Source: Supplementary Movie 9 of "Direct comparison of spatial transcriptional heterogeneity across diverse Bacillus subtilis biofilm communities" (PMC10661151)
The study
The authors compare gene expression between colonies, swarms, floating pellicles and submerged biofilms of B. subtilis NDmed by RNA-seq, then follow selected genes in living submerged biofilms with fluorescent transcriptional fusions and time-lapse confocal microscopy.

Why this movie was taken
It is one of a set following reporter genes as a submerged biofilm develops on the bottom of a microplate well (static defined glucose medium, 30 °C). Strain GM3912 (NDmed background) carries two reporters: green (Gfp) reports transcription of comGA, a competence (DNA uptake) gene; red (mCherry) reports transcription of skfA, a gene for the spore-killing factor (cannibalism). Cells transcribing neither gene are not marked. Single panel: a 3D projection of a confocal stack inside a gridded box; one image per hour for 48 h. Elapsed time is printed at lower right (0 to about 47 h). Scale bar 30 µm.

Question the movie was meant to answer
When and where in the submerged biofilm are comGA and skfA transcribed, and how do the two signals relate in space and time?

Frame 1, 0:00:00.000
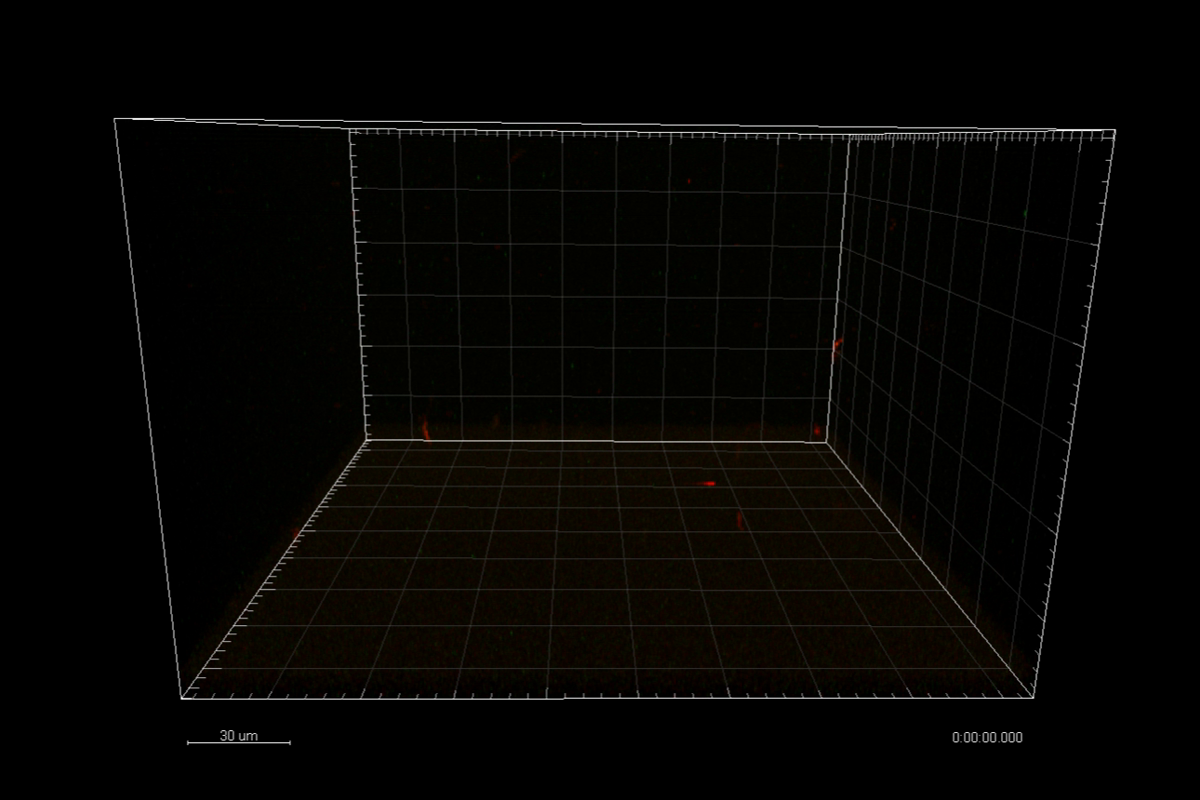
The system is a population of B. subtilis settling on the bottom of a well, where in still medium it should build a submerged biofilm whose genetically identical cells take on different roles. The movie follows two of these. In other work, crowding signals and nutritional stress raise the master regulator ComK in some cells; ComK switches on comGA, which encodes the ATPase that drives assembly of the DNA-uptake pseudopilus, and Gfp reports that transcription. As starvation sets in, phosphorylated Spo0A relieves AbrB repression and activates the skf operon, reported by mCherry; its toxin kills siblings lacking immunity, which releases nutrients and delays sporulation. Killing could also free DNA for competent cells, so the experiment asks whether the two programs share times, places or cells.

At time zero neither program is running in a community. Only a few scattered rods or short chains carry the skfA reporter, some on the floor and others apparently in the liquid above, and comGA signal is limited to rare specks near background. The mCherry in these cells is probably stable protein carried over from the preculture, though current transcription is possible. Cells expressing neither gene are invisible, so the dark floor shows reporter silence, not an empty surface.

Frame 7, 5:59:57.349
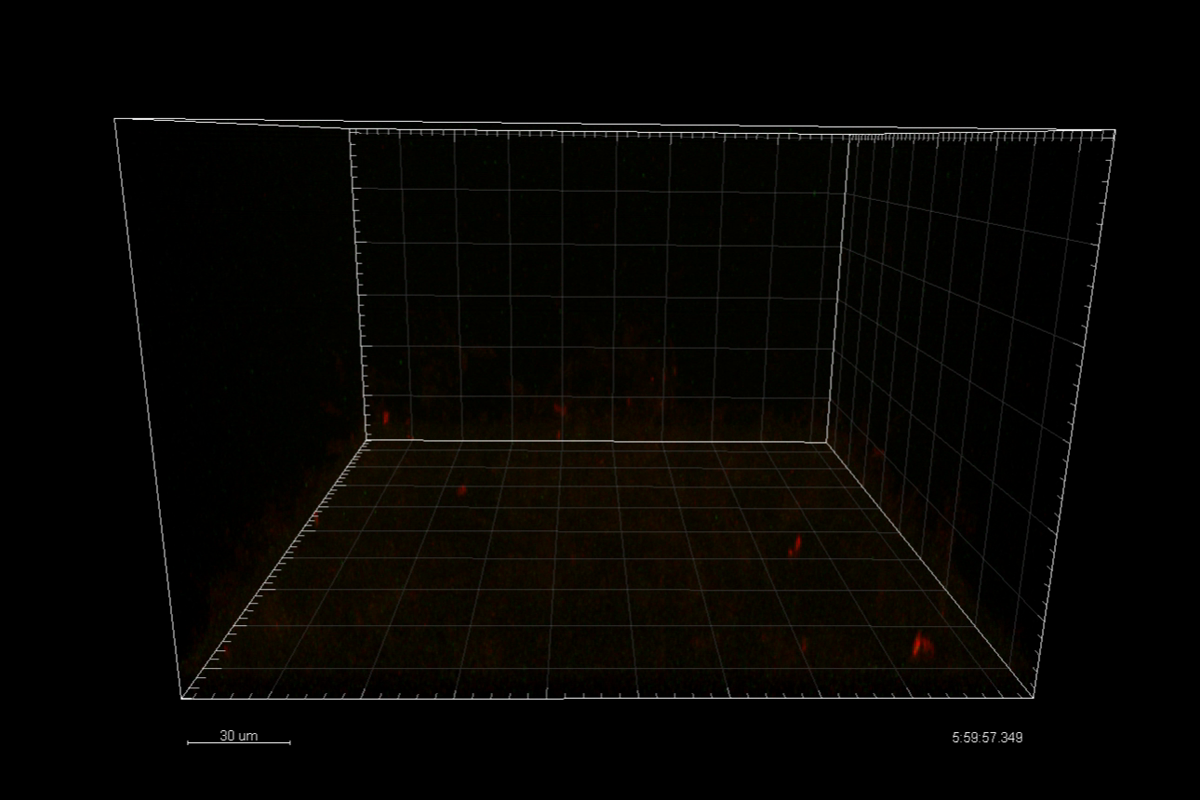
The community is probably growing in this period while both programs stay almost silent. From about 3 h, a faint haze builds near the floor and rises in wispy patches to a few tens of micrometres, which fits accumulating cells with low basal reporter expression or autofluorescence. The reporters cannot separate these, so it is only indirect evidence of biofilm growth.

Bright skfA cells remain a handful, isolated among dim or unmarked neighbours. A pair and a nearby rod can probably be followed from 3 to 6 h without forming a bright clone, as expected if most cells still have glucose and Spo0A~P stays low. Stable mCherry inherited from the preculture, or rare early activators, would explain the exceptions. These cells shift together in the last two hours, suggesting either that the young layer slides as a sheet or that the stage drifts. comGA stays near background, so competence has not visibly begun.

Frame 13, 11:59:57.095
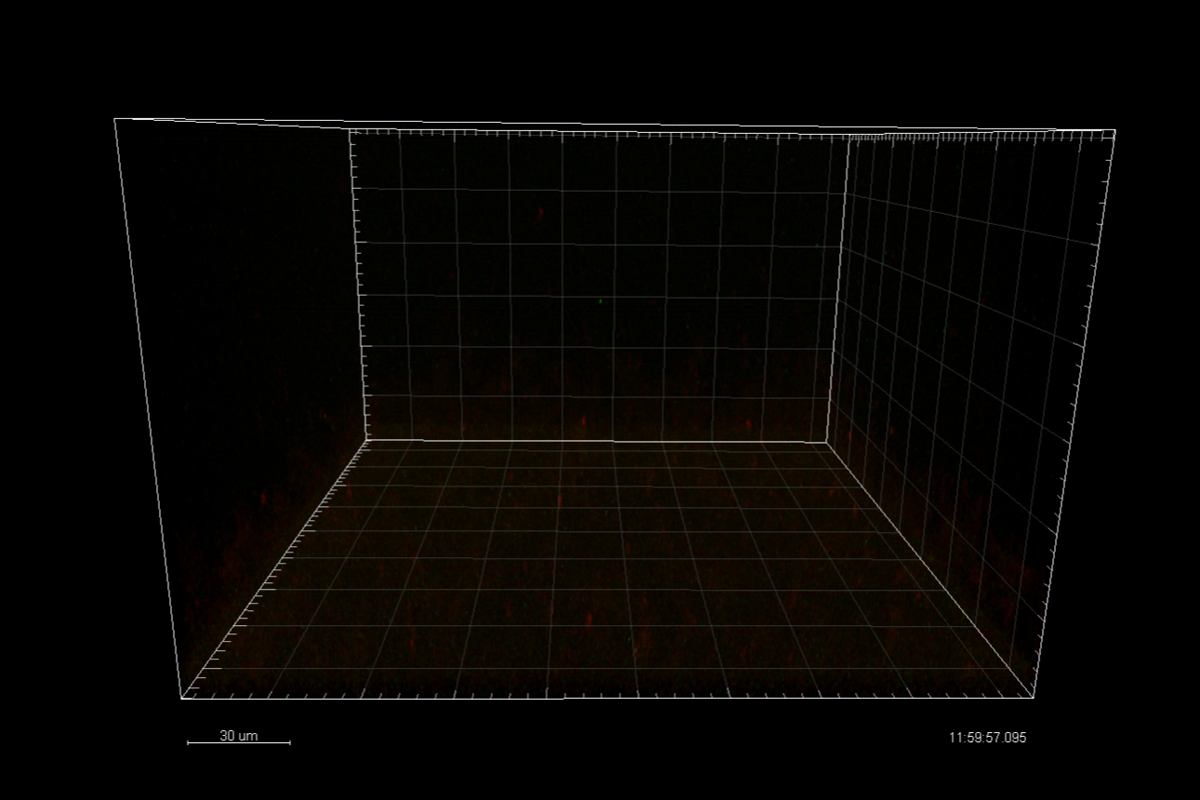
Both programs are still essentially off at 12 h, and the few strongly skfA-positive cells have gone without being replaced. The brightest cell moved to the edge of the field by 8–9 h and probably left it. The pair drifted the same way but stayed in view. Its peak brightness fell only about a tenth from 6 to 9 h, so these cells were either hardly growing or still making mCherry. Then nearly all of the pair's signal was lost between 9 and 10 h. Dilution by growth would at most halve the protein with each division, so lysis, detachment or displacement out of the imaged layer explains the loss better. Where their mCherry came from, preculture or early activation, stays open, but they founded no bright clone.

The faint haze over the floor persists, more evenly speckled with weak skfA signal, as expected if many cells now share low basal expression; autofluorescence remains possible. One comGA-bright rod lies on the floor at 8 h and is absent an hour later, probably a rare competent cell that moved away, since stable Gfp should not vanish that fast. The community apparently has not yet met the starvation or crowding needed to recruit either subpopulation.

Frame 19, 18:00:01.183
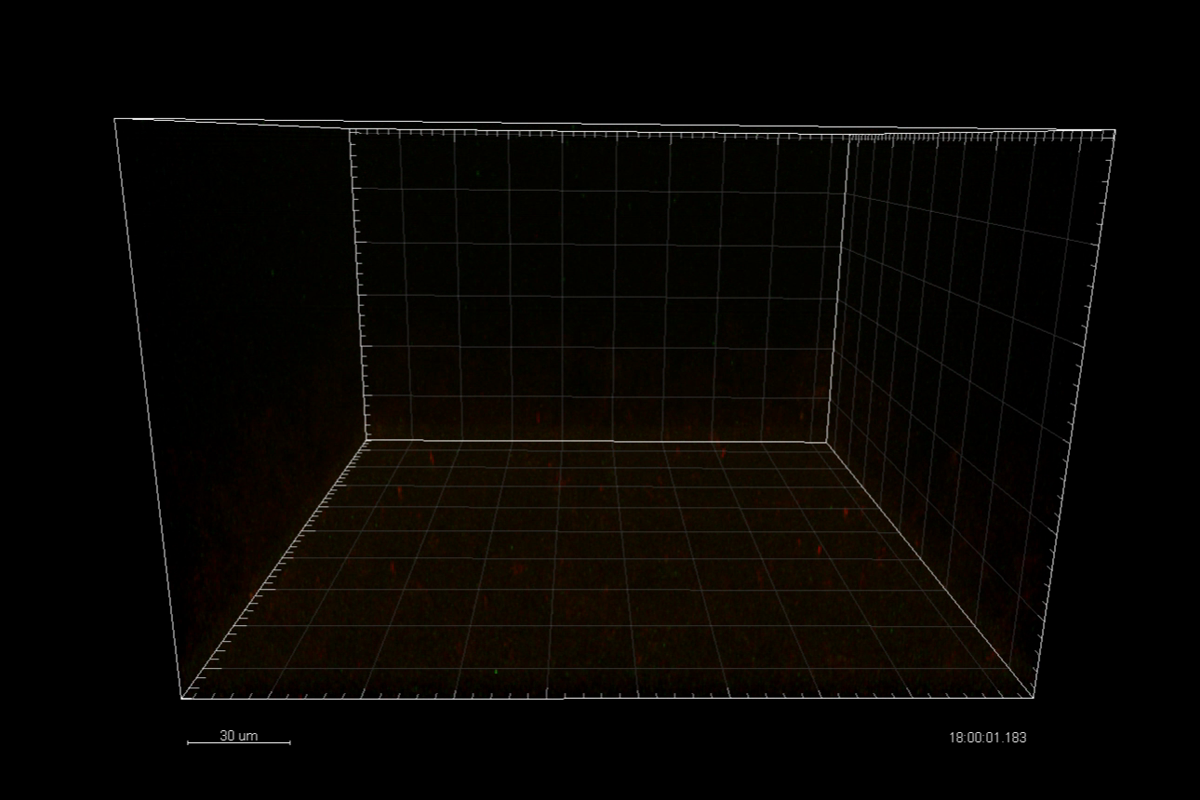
Both programs remain essentially off through 18 h, so the community has not yet made the switch that would recruit skfA or comGA cells in numbers. The haze stays low over the floor without clear brightening, suggesting that weak basal expression or autofluorescence has roughly levelled off; it does not show whether the population is still growing.

A few modestly skfA-bright cells appear among dim neighbours in most frames, without forming clusters. After this long, growing cells should have diluted any preculture mCherry, so these are probably sporadic, weak activators, or non-growing cells that kept old protein. Between 14 and 15 h about three of them appear to shift together in the same direction, as if the layer slid or the stage drifted. In the other hours they cannot be matched, so cells also come and go, by moving or by being carried.

comGA is rarer still: one bright rod lies just above the floor at 15 h and is gone an hour later, and an isolated speck lies on the floor at 18 h. Neither signal is frequent enough to relate the two programs in space.

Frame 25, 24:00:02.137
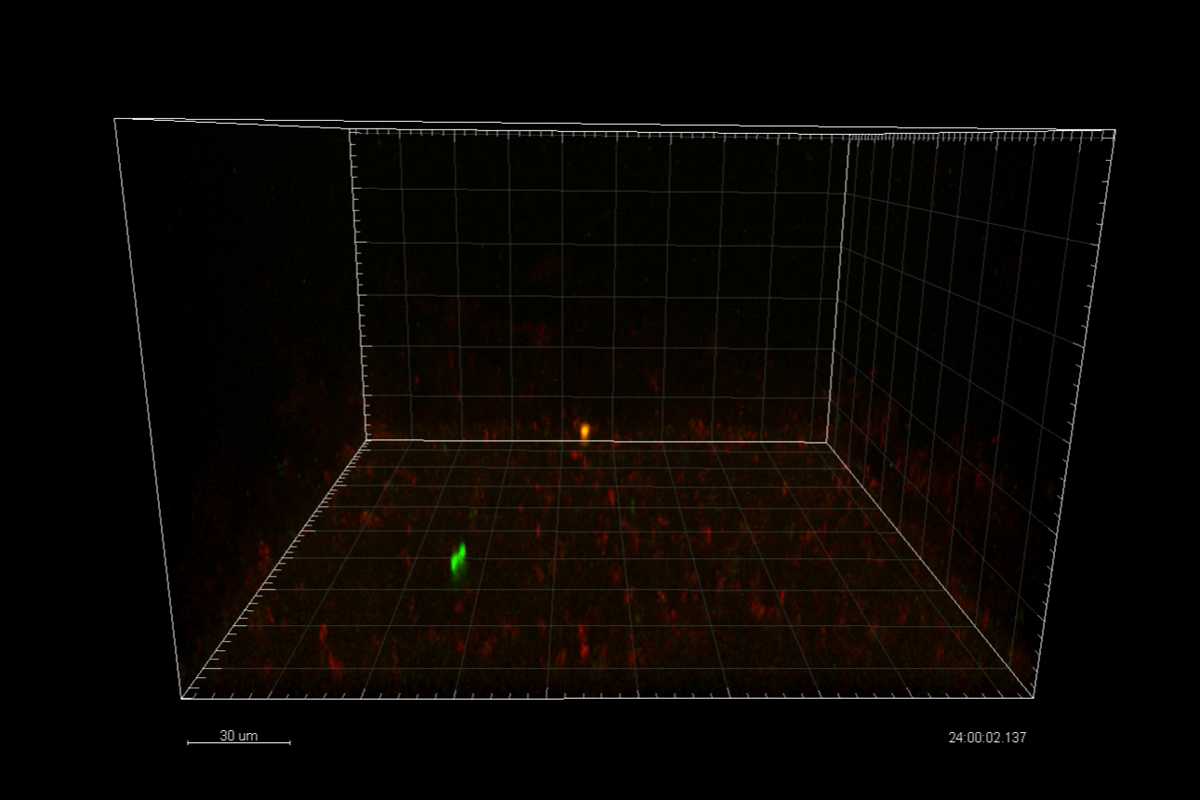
The community has begun recruiting skfA cells, probably because falling nutrients are raising Spo0A~P enough to relieve AbrB repression. From about 19–20 h mCherry-positive cells become steadily more numerous and brighter, and by 24 h they are scattered across the floor and through the lower few tens of micrometres. They arise in many separate places among dim neighbours, which fits independent cell-by-cell activation better than spread of one clone.

At 20 h a loose cluster carrying both signals lies near the front right of the floor and is gone an hour later. The floor pattern of skfA cells then cannot be matched between 20 and 21 h, unlike the hours on either side, so the layer or the field was probably displaced. One intense, mCherry-poor comGA source appears on the floor in that same hour, then narrows and resolves into two lobes. Its abrupt appearance therefore suggests arrival already bright more than rapid induction. It may be a few competent cells; in other work ComGA inhibits elongation and division in cells leaving competence (PMC4474612), consistent with the lack of expansion.

A second compact source carries both signals, through co-expression or perhaps autofluorescent debris. Both sources drift along with the skfA cells on the floor, so they probably sit in the same layer, or the stage moves. Most skfA cells show no comGA signal.

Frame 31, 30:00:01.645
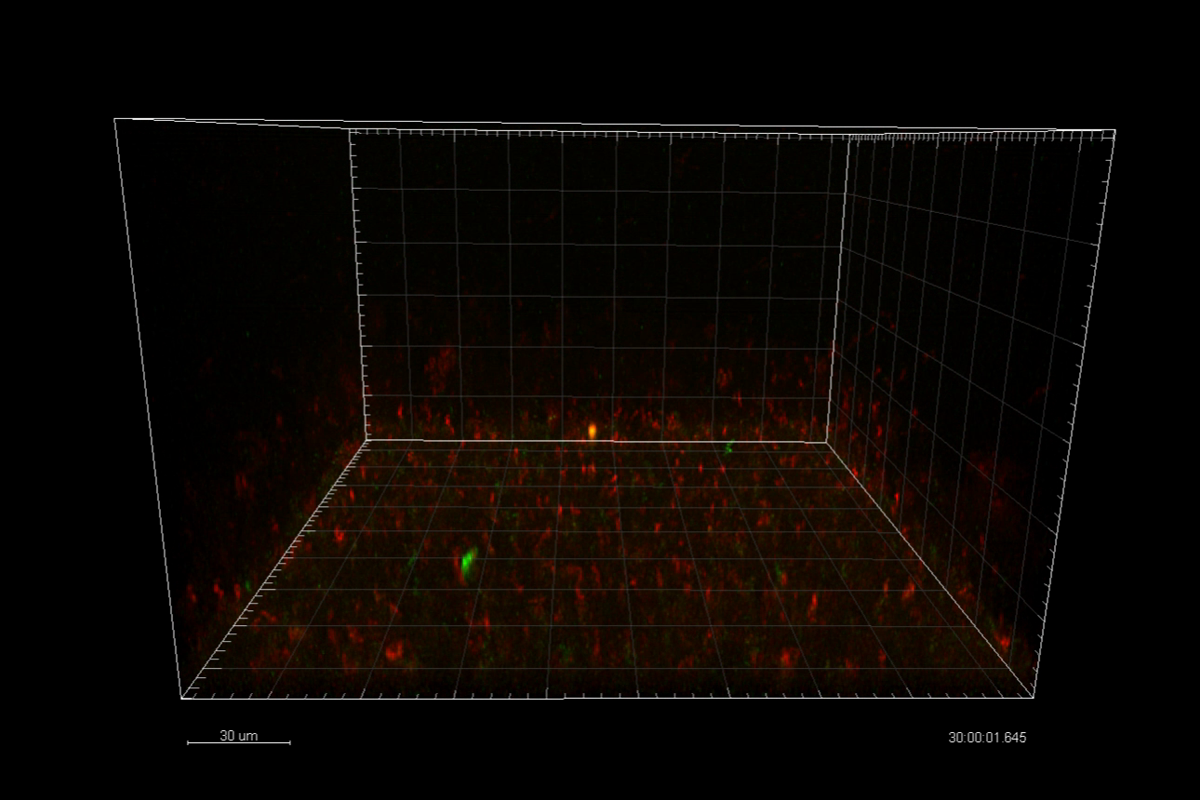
The community keeps recruiting skfA cells, and comGA now begins to show in more than one place. Bright mCherry cells become gradually more numerous among dim neighbours, across the floor and through the lower few tens of micrometres. This gradual rise fits cells crossing the Spo0A~P threshold one by one as nutrients fall, rather than a synchronous switch. Between a third and a half of the bright floor cells can be found again in place an hour later, several times more than chance, so many are settled cells rather than passing swimmers.

From about 27 h, faint comGA patches appear near the floor, and by 30 h they are scattered widely, with a brighter one toward the back. They are weak, so low ComK activity or a basal rise is as plausible as full competence. Most lie apart from bright skfA cells, but slightly more coincide than random placement would give. A few cells may therefore carry both signals, or weak light may be shared between the channels, so separate fates are not yet shown.

The original comGA source stays in place but shrinks and loses roughly 40% of its Gfp signal without founding a clone. This supports non-growing cells, perhaps with declining expression. The dual-signal source loses only about 15% of its Gfp-channel signal, so bleaching may not explain all of the decline, though an autofluorescent object could bleach differently.

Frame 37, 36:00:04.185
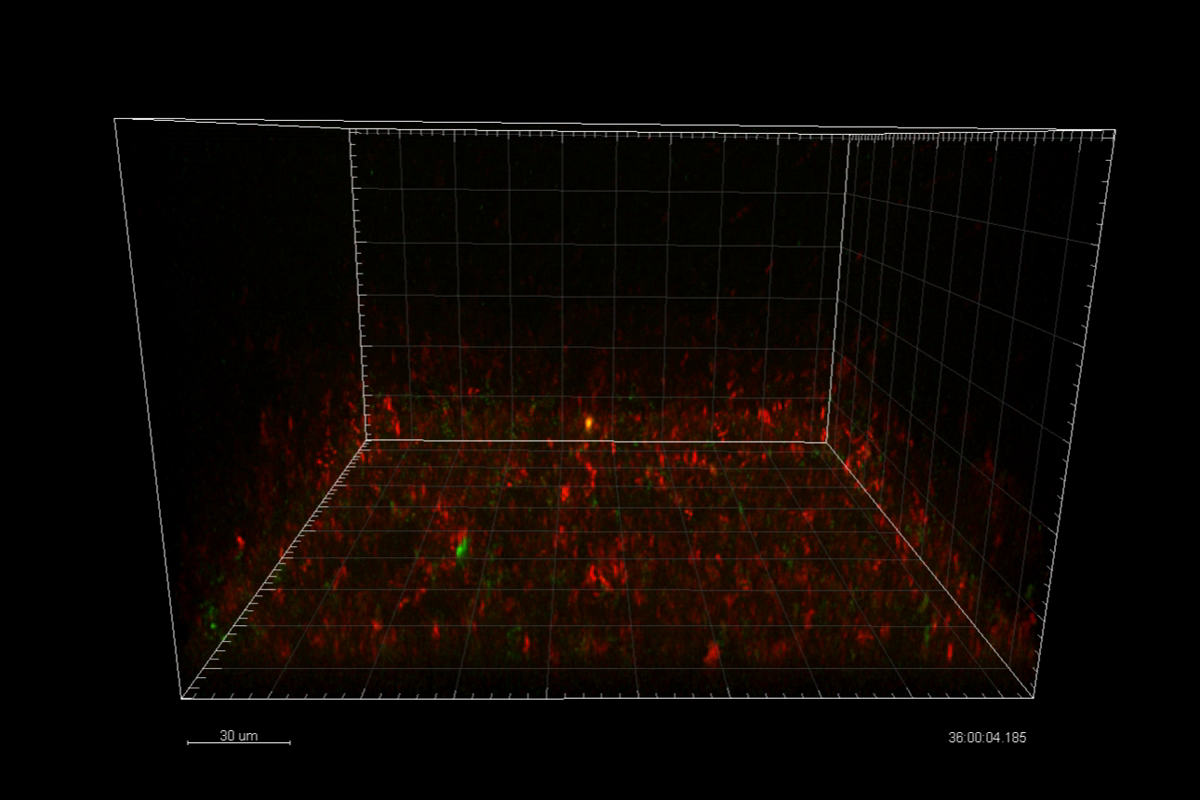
The community is now committing many more cells to skfA, as expected if starvation deepens and Spo0A~P lifts AbrB repression in a growing share of the population. mCherry-positive cells multiply and brighten through the interval, most clearly after about 34 h, on the floor and in the lower few tens of micrometres. Most still arise singly, but small clusters are evident by 36 h, one near the middle of the floor; these could be sister cells sharing a regulatory state or neighbours sharing a depleted patch, and projection may exaggerate them.

comGA recruitment lags. Weak patches come and go between hours, becoming only slightly more frequent, with a small group near the front left edge at 35–36 h. They lie among skfA cells and mostly do not overlap them. Yet the overlap that does occur is a little above chance, so a few cells may carry both signals, or weak light may be shared between channels. The programs increasingly share space; whether they remain in different cells is unresolved.

The original comGA source persists, smaller, with skfA signal beside it. That proximity has not visibly destroyed it, but skfA transcription alone does not show killing.

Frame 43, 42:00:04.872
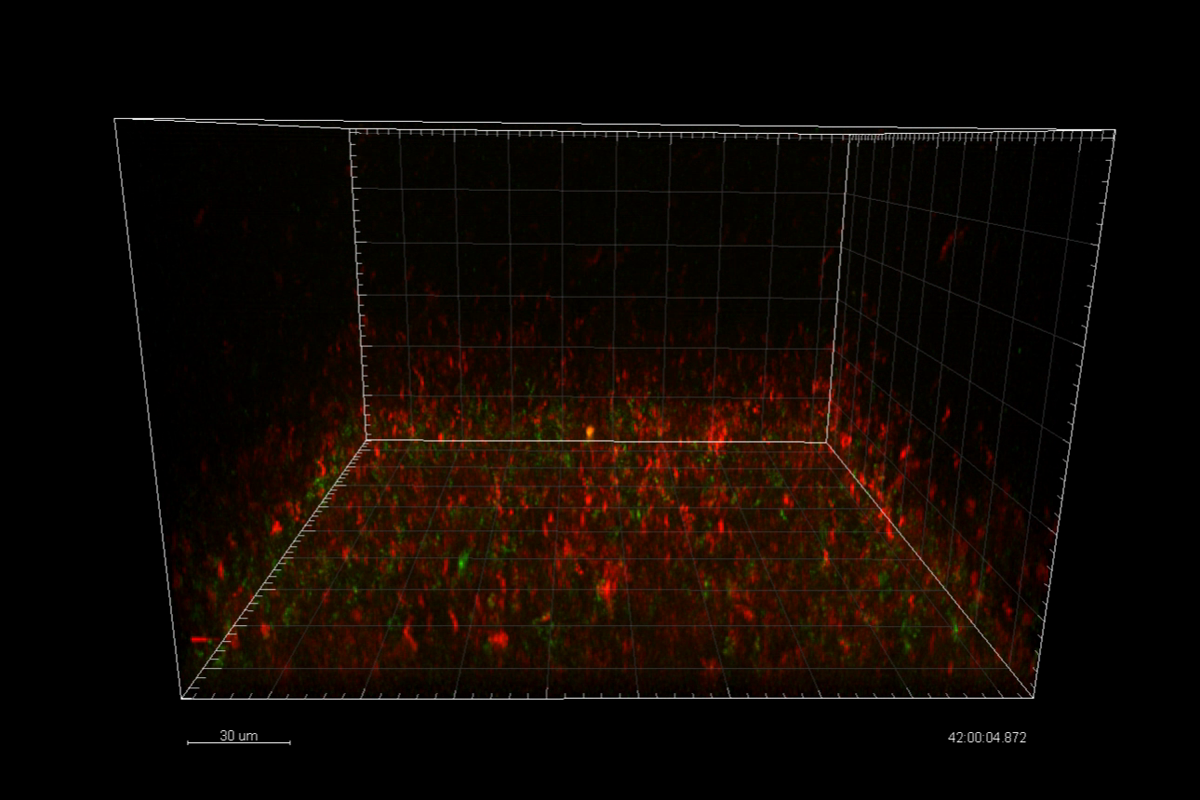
The community now recruits comGA cells in earnest, while skfA recruitment continues. Weak Gfp-positive cells and small patches rise slowly until 41 h, then roughly double on the floor by 42 h, where they are sprinkled across it and through the layer just above. ComK is probably active in a growing minority as crowding and starvation deepen, roughly 20 h after skfA began to rise. skfA signal on the floor also jumps by almost half in that hour, so a small change in the imaged depth could contribute to both.

The two populations interleave at the scale of a few cells and mostly do not overlap, but the overlap is about what independent placement would give. The movie therefore shows a shared layer without showing that one program excludes the other. In colony biofilms, comGA-expressing cells overlap little with cells expressing other genes (PMC10469600). skfA cells also extend higher than detectable comGA cells, although weak Gfp might be missed there. DNA released by killing could reach competent neighbours, but neither killing nor uptake is visible.

The skfA cluster seen mid-floor at 36 h largely disperses within an hour, as expected of shifting neighbours or projection overlap, whereas a compact skfA cluster near the front stays in place through the interval. That one could be settled sister cells. The original comGA source dims further, still without producing a clone.

